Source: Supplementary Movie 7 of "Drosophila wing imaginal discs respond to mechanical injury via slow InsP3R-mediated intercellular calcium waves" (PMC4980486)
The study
The authors film calcium in larval wing discs, in culture and in living larvae, and use gene knockdown and mutants to test which components calcium activity depends on.

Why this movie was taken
To test the role of Inx2, a key gap junction component, in a disc containing patches (clones) of inx2 G0157 -/- cells made by FRT-mediated recombination. The disc was dissected from a roaming larva and cultured ex vivo. nubbin-Gal4 drives the calcium sensor GCaMP6s in the wing pouch (brighter when calcium rises); nuclear mRFP is expressed from a ubi transgene. The colours are not stated; from the genotype, cyan should be GCaMP6s and magenta mRFP, with mutant cells being those lacking magenta. Single panel, spinning-disc confocal; by the methods, maximum projections of z-stacks taken every 10 s. The printed clock runs from 0 to 1790 s. Scale bar 50 µm.

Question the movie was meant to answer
How does calcium activity in cells lacking inx2 compare with that in the surrounding tissue, and what happens at the border between them?

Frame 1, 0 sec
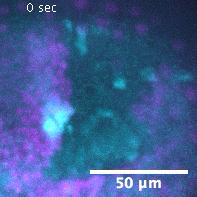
The wing pouch is a sheet of tightly packed epithelial cells that can share calcium signals. In epithelia generally, IP3 opens receptors on the endoplasmic reticulum, calcium floods the cytosol, and SERCA pumps it back. IP3 and calcium can pass through gap junctions, so one cell's release can recruit its neighbours. In flies these channels are built from innexins, including Inx2. Mitotic recombination has made this disc a mosaic: the central territory without nuclear mRFP should be inx2 mutant, while the mRFP-positive cells around it keep at least one working copy. The experiment asks whether calcium still rises in cells without Inx2, and whether a signal can cross the border.

At the start, calcium is high in one patch of mRFP-positive tissue about 15–20 µm across, large enough to hold several cells, which suggests coordinated activity. The patch ends close to the clone's edge, but one frame cannot show whether it is spreading or being stopped there. Inside the clone, baseline GCaMP6s signal shows that the cells carry the sensor, so low signal there is not simply missing reporter. Only a few isolated spots, about one or two cells in size, are brighter. These could be brief, unshared transients or persistently calcium-loaded, perhaps unhealthy cells; later frames should distinguish these.

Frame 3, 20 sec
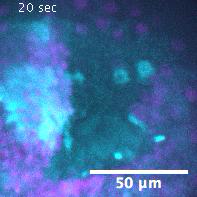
The mRFP-positive cells are passing a calcium signal to one another. In 20 s the first patch grows to more than 40 µm across, its front advancing both along the clone's border and away from it at roughly 1–2 µm/s, while the cells where it began remain calcium-high. This resolves the earlier question: the patch was spreading. Its front probably moves as IP3 and/or calcium crosses gap junctions and triggers fresh ER release in each neighbour. A second, weaker rise begins by 10 s at the outer end of the same tissue, some 10–15 µm ahead of the front, so release has more than one starting point.

On its clone-facing side, the wave lines up with the mRFP border and does not sweep inside. The mutant cells still raise calcium: single-cell-sized flashes appear at scattered sites, several lasting only one or two frames, and none recruits a surrounding patch. Most of the spots therefore look like brief transients rather than permanently loaded cells. This suggests that cells without Inx2 retain release and clearance but have lost sharing. Some flashes lie against the border, so limited crossing there cannot yet be excluded.

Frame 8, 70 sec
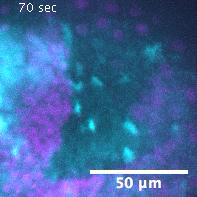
The mRFP-positive cells have carried the wave through their territory beside the clone and are now clearing it. By 40 s calcium is high for about 75 µm along that border. From 50 s the cells in the middle near the clone, among the first recruited, begin to dim, and by 70 s they form a quiet zone about 25 µm deep that runs along roughly 45 µm of the border, while the strip's outer end and the cells farther from the clone remain high. This roughly first-in, first-out order fits a self-limiting pulse of a few tens of seconds per cell, probably as IP3 receptors close and SERCA refills the ER.

The wave never sweeps into the clone, and mRFP-positive cells on its far side show no matching wave. Mutant cells keep flashing asynchronously; one cluster, perhaps two or three cells, brightens around 40–60 s but does not spread. A few mutant cells touching the border light up as the wave beside them fades. They could reflect weak, delayed crossing or independent firing, but they recruit nothing deeper.

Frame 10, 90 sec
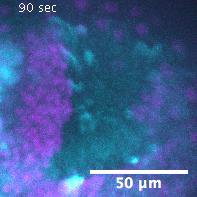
The mRFP-positive cells have nearly finished clearing the wave, and a new calcium rise has begun elsewhere in their tissue. Cells in the upper stretch beside the clone lose most of their signal between 70 and 80 s, so the quiet zone now runs along most of that border. Calcium stays high mainly in a shrinking group farther from the clone, extending the roughly first-in, first-out recovery.

The new rise starts at 80 s in strongly mRFP-positive tissue at another edge of the clone, and widens from about 5 to 10 µm by 90 s. That growth suggests recruitment of neighbours, though one cell filling up is still possible. It has not entered the clone.

Mutant cells keep firing alone: several bright at 70 s dim by 90 s while others flash, including one that appears and fades within about 20 s. The border cells also fade without recruiting deeper neighbours, so any crossing there probably dies out locally.

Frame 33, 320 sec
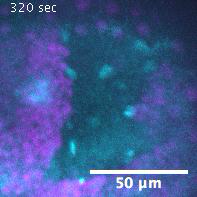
The mRFP-positive cells beside the clone have cleared the first wave and stayed mostly quiet, with a small rise about 15 µm across at the outer end of their strip at 230–240 s. By 320 s a new patch about 15–20 µm across, absent at 280 s, has lit up inside the strip about 10 µm from the clone, so several cells are probably starting a second event. The 90 s rise at the other edge was gone by 100 s and never became a wave. On the clone's far side a group of mRFP-positive cells, about 12–15 µm across, lights up at 150 s and again at 260–270 s, also without launching a wave.

The mutant cells keep firing while the strip is silent, so much of their release needs no incoming wave. Most flashes are short, but one border site stays high for about 100 s from 100 s onward, so clearance varies between cells.

Earlier I stressed solitary flashes, but that needs softening: clusters of several mutant cells, about 12–15 µm across, light up at 200 and 230–240 s. Near the second site, a dimmer, roughly ring-like group almost 30 µm long remains at 280 s, then fades, hinting at slow, short-range spread. Other innexins or residual Inx2 could permit this, though neighbours firing by coincidence remains possible.

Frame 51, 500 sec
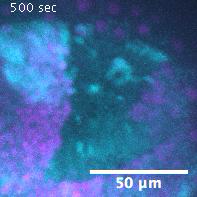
The mRFP-positive cells complete a second calcium wave and launch a third, while inx2-mutant cells keep firing asynchronously. The second wave starts haltingly: its patch reaches the clone at 330 s, dims at 340 s, and by 350 s gives way to an intense patch largely ahead of it and a weaker one on its other side. From there the signal runs along the border to the strip's far end by 400 s, its front creeping at about 0.3 µm/s, slower than the first wave, while the rear closes in at nearly 1 µm/s. Starting cells dim as cells ahead brighten, so it travels as a self-clearing pulse. The strip is mostly quiet by 410–440 s. A third patch, clear at 470 s, lines about 45 µm of border by 500 s and again does not sweep inside, so the barrier is reproducible.

Some mutant cells at the border flash during these waves, but others do so in between, so crossing is unproven.

Inside the clone, a broken arc of mutant cells about 30 µm long lights up toward the pouch margin at 400 s. An intense cluster about 10 µm across at 470 s is gone by 500 s, when a ring about 12–15 µm wide with a dim centre appears elsewhere. This second ring strengthens the case for limited local spread, perhaps through residual coupling or extracellular signals, though chance firing remains possible.

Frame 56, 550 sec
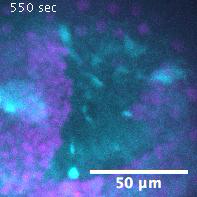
The mRFP-positive cells beside the clone shut down the third wave, but calcium deeper in the strip never fully clears. The wave holds along about 45 µm of border until 530 s, then fades there by 550 s. Deeper cells dim only partly by 540 s before brightening about twofold by 550 s, in a patch 20–30 µm across away from the border. About two-thirds of this patch was already lit at 510 s, so most of its cells seem to release more calcium on top of an unfinished response, and their ER stores were evidently not exhausted.

On the clone's far side, calcium rises at 540 s in a group that seems to include mRFP-positive cells and reaches about 15 µm by 550 s. No wave links it to the strip, so a separate start is likely.

The mutant ring breaks into arcs and patches reaching slightly outward by 530 s; its former centre lights up at 540 s and fades by 550 s. This permits weak, patchy local spread with refiring as well as isolated flashes, and coincidence remains possible. Border cells still recruit no wave inward.

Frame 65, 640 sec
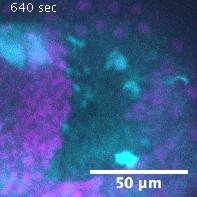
The mRFP-positive cells turn the restarted deep patch into a fourth wave. It reaches the clone by about 580 s and travels along the border at roughly 0.4 µm/s, with its tail clearing behind it. Most of the strip goes quiet between 610 and 620 s, yet a patch about 25 µm across is lit at its far end by 640 s, partly over cells active at 610 s. These cells probably recover enough releasable calcium to refire within tens of seconds.

Again no wave sweeps into the clone. However, several mutant cells hugging the border light up from 600 to 620 s, alongside and just after the wave. This strengthens the case for weak, delayed crossing about one cell deep, though independent firing is not excluded.

Deeper mutant cells act locally: an intense site grows from about 6 to 12 µm between 600 and 640 s and stays high, while others fade. Such slow growth suggests limited sharing among a few cells. The far-side group dims by 580 s and rises again by 620 s, without making a wave.

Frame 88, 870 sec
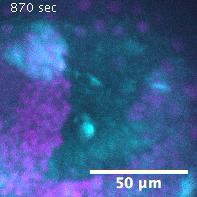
The mRFP-positive cells finish the fourth wave by 680 s, then make only small, failed starts for about two and a half minutes. A patch up to 18 µm long lights deep in the strip at 730–740 s and is gone by 760 s; another, about 20 µm across, flares elsewhere in the strip at 780 s and has nearly vanished by 790 s. These cells can therefore release calcium during the pause, but the signal dies before it travels. At 830 s a patch about 10–15 µm across appears near the strip's outer end, and this one recruits neighbours until it spans about 30 µm at 870 s. Its front again stops at the clone. Whether a start grows into a wave probably depends on how close the surrounding cells are to firing, for example on their IP3 level, and not on ER refilling alone.

Mutant cells keep firing asynchronously throughout the pause. Several on the border flash at 680, 720 and 760 s with no wave beside them, whereas those facing the front at 870 s stay mostly dim. This weakens my earlier case for delayed crossing at 600–620 s: border cells can evidently fire independently. The intense mutant site is gone by 680 s, showing that its cells can clear calcium.

On the far side, a small mRFP-positive group is active at 660–680, 760 and 870 s without launching a wave.

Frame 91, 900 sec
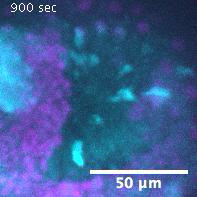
The mRFP-positive cells carry the fifth wave deeper into their strip, away from the clone, and clear it behind. Cells along the border, lit at 870 s, dim gradually to 890 s and are nearly quiet by 900 s, while calcium intensifies in deeper cells. A separate group fires about 10 µm ahead of the main patch at 890 s, and by 900 s the gap has filled, giving an active zone over 40 µm long. That group may be a second initiation site, or the wave may have reached it through tissue outside the field. Either way, coupled cells merge separate rises into one wave.

One mutant border cell brightens at 890 s, and by 900 s a dim group reaches roughly 15 µm inward. The delay again permits weak crossing, but mutant cells far from the wave fire too. About 10–13 µm inside the clone, where the neighbouring strip is silent, the 870 s site is off by 880 s as another nearby lights up and enlarges to about 16 µm long by 900 s, compatible with short-range sharing or independent firing.

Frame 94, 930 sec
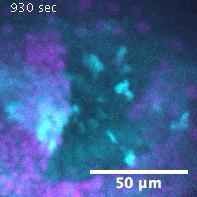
The mRFP-positive cells turn their calcium activity back toward the clone. From the deep zone lit at 900 s, a front crosses about 15–20 µm to the border by 910 s (1–2 µm/s, as fast as the first wave). It then runs along that edge, about 10 µm by 920 s and perhaps 5 µm more by 930 s, with the strongest signal near its leading edge. Cells behind dim, first deep in the strip, so this is again a travelling, self-clearing pulse. My description of the fifth wave as moving away from the clone was therefore incomplete: it, or a merged new initiation, returned.

The wave still does not sweep inside. One mutant-side spot touching the brightest border cells appears by 920 s and persists, consistent with leakage about one cell deep, but it recruits no one.

Deeper mutant cells stay asynchronous. One site swells to about 10 µm at 920 s and shrinks by 930 s, while a central site dims then brightens again, suggesting local refiring.

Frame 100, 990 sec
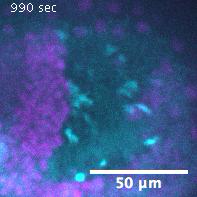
The mRFP-positive cells complete the returning wave and clear it. Its front runs another 10 µm or so along the border by 940 s, then largely stalls at the end of the strip. The rear catches up at roughly 1–1.5 µm/s, splitting the active zone into two patches by 970 s, and by 990 s almost the whole strip is quiet. The cells shut down roughly in the order they were recruited, fitting pump-driven recovery.

Again no wave sweeps into the clone, but mutant cells give the best hint yet of leakage. A border cell lit at 940 s is joined by neighbours, and the dim group reaches about 10–15 µm inward by 980–990 s, after the wave beside it has gone. Another mutant site near the border, farther along the wave's path, lights up only at 990 s. That order suits weak, delayed crossing, perhaps a few cells deep rather than one as I suggested.

Independent firing remains possible: a deeper mutant site stays active or refires throughout, and a group at the clone's far edge peaks at 970 s without contact with the wave.

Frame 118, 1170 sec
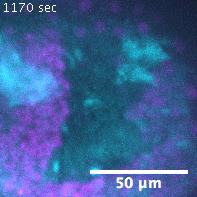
The mRFP-positive cells send no travelling wave for about two minutes, then fire a sixth. The pause is not silent: about 25 µm of tissue at the strip's outer end lights up at 1040 s, goes dark by 1050 s and lights again at 1060–1080 s, without spreading along the strip. By 1130 s a new patch there lines over 30 µm of border. By 1170 s the signal's front has moved about 15–20 µm farther along the strip (roughly 0.5 µm/s), while the first border cells have cleared. The wave still does not sweep inside.

During that pause, at 1070–1080 s, mutant cells light up in a broken chain about 40 µm long beside the border, and most are quiet by 1110 s. One end of the chain adjoins the small rise, but the rest lies beside quiet tissue. This weakens the 940–990 s leakage reading, because border mutant cells can fire together where no wave has just passed.

The largest mutant activity yet builds at the clone's far edge: a ring-like group at 1110 s, seemingly including mRFP-positive cells, is followed by brighter patches farther into mRFP-negative tissue, about 25–30 µm across by 1170 s. That progression suggests slow relay through residual coupling or extracellular signals, perhaps even crossing there, though separate firings remain possible.

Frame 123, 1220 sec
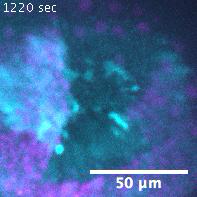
The mRFP-positive cells re-excite tissue they had just cleared, turning the sixth wave into a broad calcium-high zone. Its contact with the clone runs another 25 µm or so along the border by 1200 s (nearly 1 µm/s), then advances slowly. Meanwhile its rear spreads backward: calcium rises again from about 1190 s in outer border cells that were quiet at 1170–1180 s, and by 1220 s the zone lines over 60 µm of border. Such a rear does not clear as in earlier pulses, perhaps because sustained IP3 outlasts SERCA recovery.

The wave still never sweeps into the clone. Mutant cells beside it light up at 1210–1220 s, after the front has arrived, consistent with shallow leakage, but others fired nearby at 1180–1190 s.

The far-edge group breaks up, its centre dims, and by 1220 s broken arcs lie roughly 10–15 µm away, inside the clone and dimly in mRFP-positive tissue. This permits a slow, patchy relay, perhaps by extracellular signals or other innexins, but equally a set of separate firings. A separate mutant site intensifies from 1200 s to about 10 µm, possibly independently.

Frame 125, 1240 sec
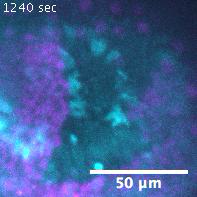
The mRFP-positive cells abruptly end the broad calcium-high state: signal fades first next to the clone by 1230 s, and by 1240 s most of the strip is quiet. Only a zone at the leading end stays lit, having advanced about 10–13 µm into previously quiet cells (roughly 0.6 µm/s). Such rapid, nearly collective clearance weakens my suggestion of sustained IP3; a broad pulse with delayed recovery fits better.

As that tissue shuts down, mutant cells along the border brighten in a broken chain about 30 µm long and up to 10 µm deep. Farther along, a spot at the edge at 1220 s is succeeded by one about 5 µm inward. This order supports slow, shallow leakage, although much of the similar chain at 1080 s arose beside quiet tissue.

From the far edge, the relay may continue: new mutant groups light up about 10 µm beyond the earlier arc, while the intense site broadens. The clone's centre stays quiet, so neither activity has swept through it.

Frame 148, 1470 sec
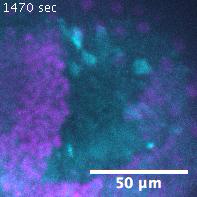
The mRFP-positive cells of the strip finish their sixth wave and fall silent, while mutant cells keep firing. The leading zone is almost gone by 1260 s. A separate patch 20–30 µm long lights the strip's outer end at 1250–1260 s but dies by 1270 s instead of travelling, and no wave enters the strip by 1470 s. Both starting a signal and recruiting neighbours therefore seem to vary with time.

During this silence, mutant cells along the border still flash at 1280, 1390 and 1430 s, and by 1470 s they form a broken chain roughly 25 µm long. The strip beside them has been without a wave for about 200 s, so such chains need no neighbouring wave, and the 1240 s order is weaker evidence for leakage than I suggested.

On the far side, an mRFP-positive group becomes intensely active: lit from 1310 s, over 20 µm across at 1330 s, nearly 30 µm long at 1370 s, then lit only at its outer end at 1390 s. That order fits a small self-clearing pulse moving away from the clone. Overlapping cells light again by 1430 s, probably refiring.

The mutant relay does not continue as an organised front; by 1360 s only scattered sites remain. Any sharing without Inx2 therefore seems to fade, whether it uses other innexins or extracellular signals.

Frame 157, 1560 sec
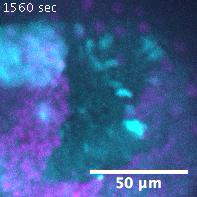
The mRFP-positive cells break more than four minutes of quiet with a seventh wave. Their strip is still silent at 1540 s, yet by 1560 s calcium is high across about 30 µm, so recruitment ran at roughly 1.5 µm/s or faster, unless several sites fired together. Another group about 10 µm ahead is also lit, probably a separate initiation site.

The wave stops sharply at the clone, where the adjacent mutant cells are dim. Many had just fired, so refractoriness could contribute this time, but earlier waves stopped there too.

Before the wave, the mutant border chain joins into a line about 30 µm long by 1520 s, then gives way by 1540 s to patches roughly 10 µm deeper. This inward shift, with no wave beside it, favours slow sharing between mutant cells; I was too quick at 1470 s to say the relay fades. At the far edge, one mutant site stays high or refires for about 80 s, and an intense one appears nearby by 1560 s.

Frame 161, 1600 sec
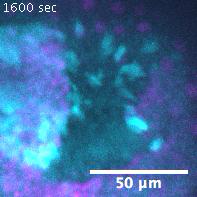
The mRFP-positive cells turn the seventh wave into one of the most extensive of the movie, because two initiation sites fuse. By 1570 s the tissue between the main patch and the group ahead of it has filled in, and calcium extends about 20 µm past that group (roughly 2 µm/s). By 1580 s nearly 70 µm of the strip is lit. The front then creeps at only 0.2–0.3 µm/s, while the cells recruited earlier near the clone begin clearing. Separate starts let coupled tissue fill faster than a single front would.

Again no wave sweeps into the clone. Mutant border cells do respond in a suggestive order, from faint spots at 1570 s to an intense cell at 1590 s and a chain about 15 µm long by 1600 s. That fits shallow, delayed leakage, though similar chains arose without waves. Since these cells can fire, general refractoriness, which I raised at 1560 s, is a less likely explanation for the block.

Deeper mutant cells keep firing in scattered groups; the intense far-edge site swells until 1580 s, then shrinks, without launching a wave.

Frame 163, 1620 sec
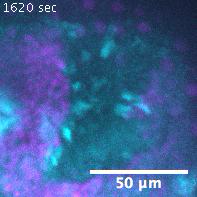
The mRFP-positive cells end the seventh wave almost as quickly as they spread it. Calcium falls first in the middle of the strip by 1610 s, then through its upper part and most of the leading end, leaving by 1620 s only a deep patch about 25 µm long and a dimmer stretch of roughly 30 µm of border cells, brightest over its last 10 µm. The front barely advances before it dies, so cells ahead probably no longer receive enough IP3 or calcium to fire while pumps clear those behind.

The mutant border cells continue in suggestive order. The cell intense at 1590–1600 s gives way to a dimmer group reaching about 10 µm inward, while another mutant cell, some 12 µm farther along the wave's path, lights at 1610 s and intensifies as the wave beside it fades. This supports shallow, delayed leakage, though relay between mutant cells could look similar.

At the far edge, the intense site shuts off and a broken group about 15 µm across lights nearby, partly touching mRFP-positive tissue. A separate mRFP-positive patch there rises at 1610 s, then dims without launching a wave.

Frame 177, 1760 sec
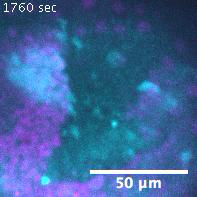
The mRFP-positive cells finish the seventh wave, rest, and fire an eighth. The wave's last deep patch fades by about 1650 s. At 1670 s another patch, about 25 µm long and some 15 µm farther along the strip, flares in cells that had taken part in the seventh wave about a minute earlier, but it dies by 1690 s without reaching the clone, so local refiring does not guarantee a wave. The strip is still quiet at 1740 s; a patch over 20 µm across appears by 1750 s and calcium is high across 30–40 µm by 1760 s. Recruitment at roughly 1–1.5 µm/s, or several near-simultaneous starts, could explain this. The wave again meets the clone along a sharp edge.

After the seventh wave, mutant cells up to about 10–12 µm from the border flash between 1640 and 1670 s, then mostly fade by 1710 s, consistent with delayed leakage. But a mutant border cluster about 8–10 µm across fires at 1730–1740 s, before the eighth wave is visible, so leakage from that wave is unlikely to explain it.

Deeper, an intense mutant group stays high for about 70 s before shrinking, while others fire elsewhere: release persists, without wave-scale coordination.

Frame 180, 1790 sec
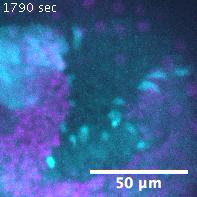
The mRFP-positive cells send the eighth wave deeper into their strip, clear it beside the clone, then light up the strip's outer end. The front gains only a few µm along the border by 1770 s while calcium spreads away from the clone to the field's edge. By 1790 s over 20 µm of border is quiet, yet about 25 µm of border at the outer end is bright. Roughly half of that outer patch was already lit at 1760 s and little of it went dark in between, so this is mostly lasting or newly recruited activity; only a small part can have refired.

No wave has swept into the clone. A mutant border cell lights at 1780 s as the wave beside it fades, and another appears farther back by 1790 s, consistent with shallow, delayed leakage but not proof. Mutant cells far from the wave fire in scattered spots, some lasting one frame, while one far-edge site stays high for 30 s.

Across the movie, cells without Inx2 release and clear calcium but lack wave-scale coordination, supporting Inx2 gap junctions as the main route. Taken together, mutant cells within about 5 µm of the border are more active 20–60 s after a wave arrives beside them than at other times, and deeper cells are not. Weak crossing about one or two cells deep is therefore likely, though an extracellular signal could do the same; sharing among mutant cells remains unproven.

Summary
The wing pouch epithelium can turn local calcium release into tissue-wide waves. In cultured discs from other work, waves need IP3-receptor function, ER stores and gap junctions [PMC5317010]. Here, mRFP-positive cells beside the clone produced about eight waves, at roughly 0–90, 320–410, 460–540, 550–680, 830–990, 1120–1260, 1550–1640 and from 1750 s. Fronts moved at about 0.3–2 µm/s, and cells usually dimmed in about the order they were recruited, so most waves were self-clearing pulses. Between waves the strip made smaller patches that died without travelling (230, 730–780, 1040–1080, 1250, 1670 s), yet it stayed quiet for over four minutes from 1270 to 1540 s. Some cells refired within tens of seconds. Starting a wave therefore probably depends on IP3 supply and on how ready neighbours are to fire, more than on store refilling.

The mRFP-negative cells, presumed inx2 mutant, fired throughout as single cells, small clusters and occasional rings or chains. They could release and clear calcium, but no coordinated wave swept through them. mRFP-positive tissue on the clone's far side made only local events, up to about 30 µm long.

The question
The movie answers this clearly at wave scale. Cells lacking Inx2 remain active but fire in scattered, asynchronous groups, while coupled neighbours share large waves (500, 930, 1580 s). At 1470 s they fire beside a quiet strip, so they need no incoming wave. Each wave reaching the clone stops or runs along its border (20, 500, 930, 1570–1600, 1760 s). The paper's companion movies agree: an unmanipulated disc repeatedly fires pouch-wide waves, whereas a disc with Inx2 knocked down only twinkles in single cells and small groups.

At the border, crossing is weak, late and shallow. Individual cases mislead, because border cells also fire without waves (part of the 1080 s chain, 1470, 1740 s). Averaged over the movie, however, mutant cells within about 5 µm of the border are more active 20–60 s after a wave arrives beside them, in seven of eight waves, and deeper cells are not. Leakage one or two cells deep or a secreted signal could explain this. One clone in one disc, without rescue or a control clone, supports Inx2 gap junctions as the main route.

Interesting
1. Coupling may suppress solitary flashes. While the strip is quiet, the clone produces roughly eight times as many local events per area, perhaps because coupled cells dilute IP3 into their neighbours. In other discs, drug block of gap junctions also brings out spikes [PMC8601605]. Moderately sure, though far-side mRFP-positive cells also fire locally, and spikes in one culture medium resisted an IP3-receptor blocker [PMC5317010], so their calcium source may differ. Test: count events per cell in mutant, control and inx2-rescued clones, with and without IP3-receptor knockdown.

2. Mutant cells may retain slow local sharing, but the evidence is weak. Rings and arcs appear at 500–550 s, and a patchy relay at 1110–1240 s. Yet over the whole movie, flashes do not follow one another within 15 µm and 30 s more often than chance, and recruitment by about 15% of flashes would have shown. Low confidence; rare or slower spread remains possible. Test: knock down other innexins or block extracellular signalling in clones.

3. Coupled tissue is not equally prone to waves. The strip fires repeatedly, while far-side mRFP-positive cells never launch a large wave. mRFP above the clone's level is about twice as strong in the strip near the clone as in its deeper part or on the far side, which would fit two working inx2 copies against one, though tissue depth also matters. Waves pass freely into that deeper part, so copy number alone is an unlikely cause; regional IP3 supply or a small connected area fits better. Sure of the difference, unsure of the cause. Test: uncage IP3 at matched sites and map inx2 genotype and Inx2 protein.

